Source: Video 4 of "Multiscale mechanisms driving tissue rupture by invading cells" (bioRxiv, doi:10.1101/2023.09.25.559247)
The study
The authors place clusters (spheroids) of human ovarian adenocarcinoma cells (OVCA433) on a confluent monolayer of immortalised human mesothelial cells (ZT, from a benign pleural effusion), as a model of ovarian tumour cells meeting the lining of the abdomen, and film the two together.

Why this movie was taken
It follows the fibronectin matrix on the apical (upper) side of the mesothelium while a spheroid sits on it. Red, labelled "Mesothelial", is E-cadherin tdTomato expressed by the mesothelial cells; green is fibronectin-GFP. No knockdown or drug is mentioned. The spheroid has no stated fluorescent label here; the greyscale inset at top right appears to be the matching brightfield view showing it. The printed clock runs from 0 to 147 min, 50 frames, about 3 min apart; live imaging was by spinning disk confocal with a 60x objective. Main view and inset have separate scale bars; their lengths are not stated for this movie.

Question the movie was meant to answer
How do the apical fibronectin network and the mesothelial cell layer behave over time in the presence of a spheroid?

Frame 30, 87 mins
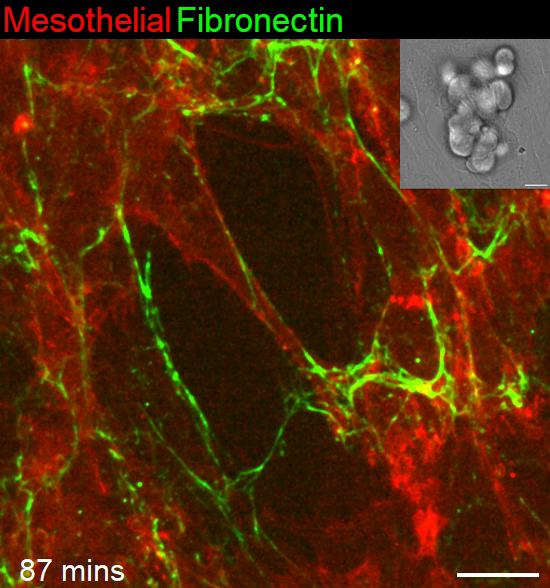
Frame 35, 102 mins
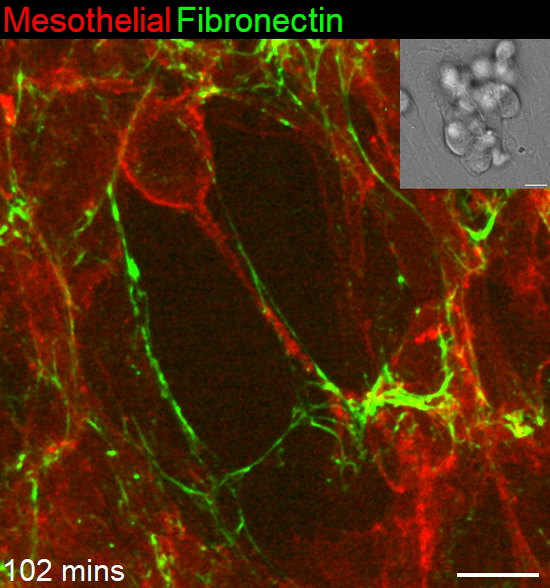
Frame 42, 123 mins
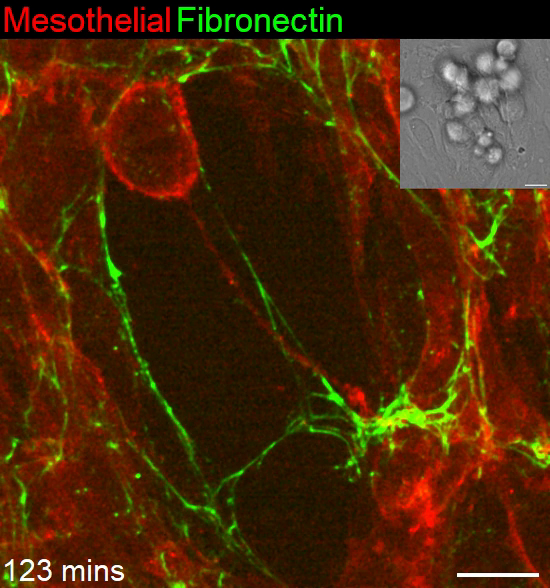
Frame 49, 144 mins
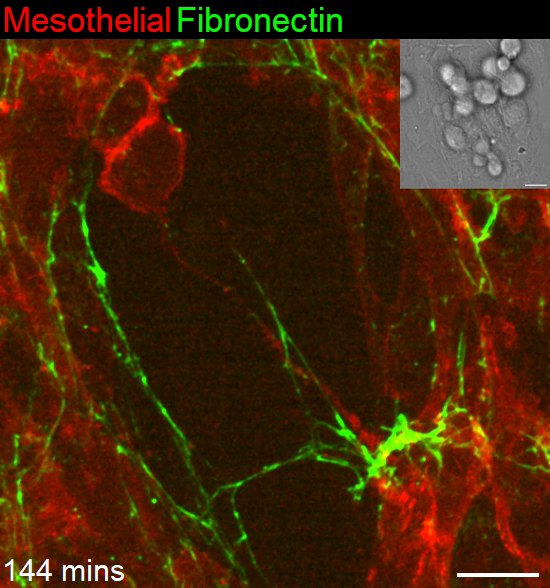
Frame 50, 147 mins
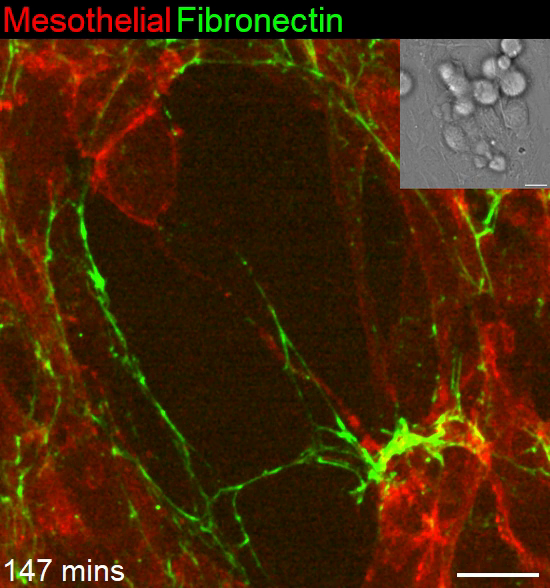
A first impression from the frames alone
The central cord loses its visible upper connection yet stays extended without obvious recoil. Seen: from 132-138 min the cord seems to end in open space, but it remains long and fairly straight to 147 min. A tensed free-ended fibre should recoil or curl, as other strands appeared to do earlier. Inference: either its tension was already low, or it is stuck along its length to something not labelled, such as flattened tumour cells or residual basal matrix, or a thin dim continuation still holds it. If tumour cells hold it, this is indirect evidence of tumour-matrix attachment in the breach. It also weakens my reading that straight means taut.

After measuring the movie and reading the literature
One fibronectin cord snaps and springs back
In one movie, one stretched fibronectin cord crossing the hole under a tumour cluster breaks at about 126-132 minutes and its remaining lower piece shortens by about 16%, so the cord was carrying tension rather than slack, contrary to the first reading.

Limits first: this is one cord in one movie (1 of 1), sampled every 3 min, without a z-stack, laser cut or tumour-membrane label. The cause of the break and the nature of any anchorage are therefore untested.

The mesothelium under the tumour cluster opens into a large breach crossed by a thin fibronectin cord. The first reader saw its upper connection vanish without recoil and suspected low tension, sticking or a hidden continuation. The connection is indeed lost and the remainder stays long and straight. But it does recoil.

Bright beads along the cord serve as marks. The cord is continuous through frame 43 (126 min), a faint thread remains in frame 44, and both ends are free from frame 45. Beforehand, one short interval crept from 14 to 21 px while the lower cord changed by about 2%. It then opened to 146 px. The lower piece shortened from a mean of 241.5 to 201.9 px, about 16%, with a time constant near 8 min. Shortening was 29% by the break, 24% next, and 7% at the base. One bead pair on an intact neighbouring cord stayed at 184-188 px; a second, noisier pair varied by -3 to +5%, so the basal change is uncertain.

A hidden continuation is unlikely: the gap is at background from frame 45, while the same test detects the dim stretch of cord just below. Loss of focus is unlikely because the end beads stay bright, but not excluded. Integrated signal rose about 23% in the end segment and fell 7% in the next, and the node's motion after the break was irregular. A neighbouring strap cell was rounding at the same time, which could move the upper stub but not shorten the disconnected lower piece.

The best reading is a tensed cord that parted at a weak link and relaxed slowly and partially. Absence of curling is not absence of tension. Drag, side attachment, a thicker branched base or slow fibre relaxation could each keep the rest extended; nothing here identifies tumour cells as the anchor, and a protease could have weakened the link.

The source paper states that the apical fibronectin network fractures in this movie. Figure 3 and Supplementary Figure 2 show no recoil measurement. The three other movies opened carry no fibronectin label. The nearest paper opened shows released engineered fibronectin fibres contracting 3.3-fold; the classic study of cell-made fibrils could not be opened. What is left as new is small: a measured creep, break and partial recoil of one cord, which reverses the first reader's inference.

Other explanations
1. Low tension throughout. Against: -16% overall, -29% near the break. About 0.05. Low strain in the base alone is not excluded, because its -7% is near the control scatter.
2. Dim continuation still holding it. Against: background-level gap from f45, with the same test detecting the dim stretch of cord below; for: a faint thread in f44. A thread below the detection limit cannot be excluded. About 0.05.
3. End leaving focus or tilting. Against: both end beads stay bright and separate from one another, and the intact cord does not shorten. For: the end segment's integrated signal rises about 23%. About 0.1; no z-stack to settle it.
4. Stuck along its length to tumour cells or residual matrix. Complete sticking is refuted; partial sticking, mainly at the base, is untested. About 0.3 as a contributor, not exclusive of the best explanation. The inset is too small to place cells on the cord.
5. Protease cut as trigger. Untested; it would still need tension for the recoil.
6. Passive drag by the rounding strap cell. Could move the upper stub; does not explain shortening inside the lower piece after it is disconnected.

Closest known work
Nearest opened: PMC5645409 (passages), engineered fibronectin nanofibres contract 3.3-fold on release, in a fast (2.9 s) and a slow (157 s) phase. Same: pre-strained fibronectin shortens when freed. Differs: cell-free, in water, larger and faster.
PMC12055646 (opened by passages): cell-derived fibrils are viscoelastic; it cites Ohashi 1999 for stretch up to four times resting length. Differs: about 3% strain, no breakage.
Ohashi 1999 (PMC26752): could not be opened; it may already show recoil of cell-made fibrils.
PMC12110144 (opened by passages): spheroid clearance of mesothelium; the passages returned say nothing on fibre recoil.
PMC3741624 (not opened; abstract): cells pull on and stretch fibronectin fibrils.
Left as new: only the measured creep, break and slow partial recoil of one cord in a tumour-mesothelium breach.

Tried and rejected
Automatic following lost the upper stub bead at f47-50 and it was re-picked by hand. Region-wise phase correlation gave different motions by region, so only bead-to-bead distances were used. Quoting changes from f43 alone exaggerated the middle segment (39.7 px is its pre-break maximum), so means of f36-43 and f48-50 are used instead. The nearby red tether is a different strand, stays attached and kinks after f46; its slack was not measured. Videos 1, 2 and 5 have no comparable strand label. The first reader's 'other strands that recoiled earlier' were not measured.

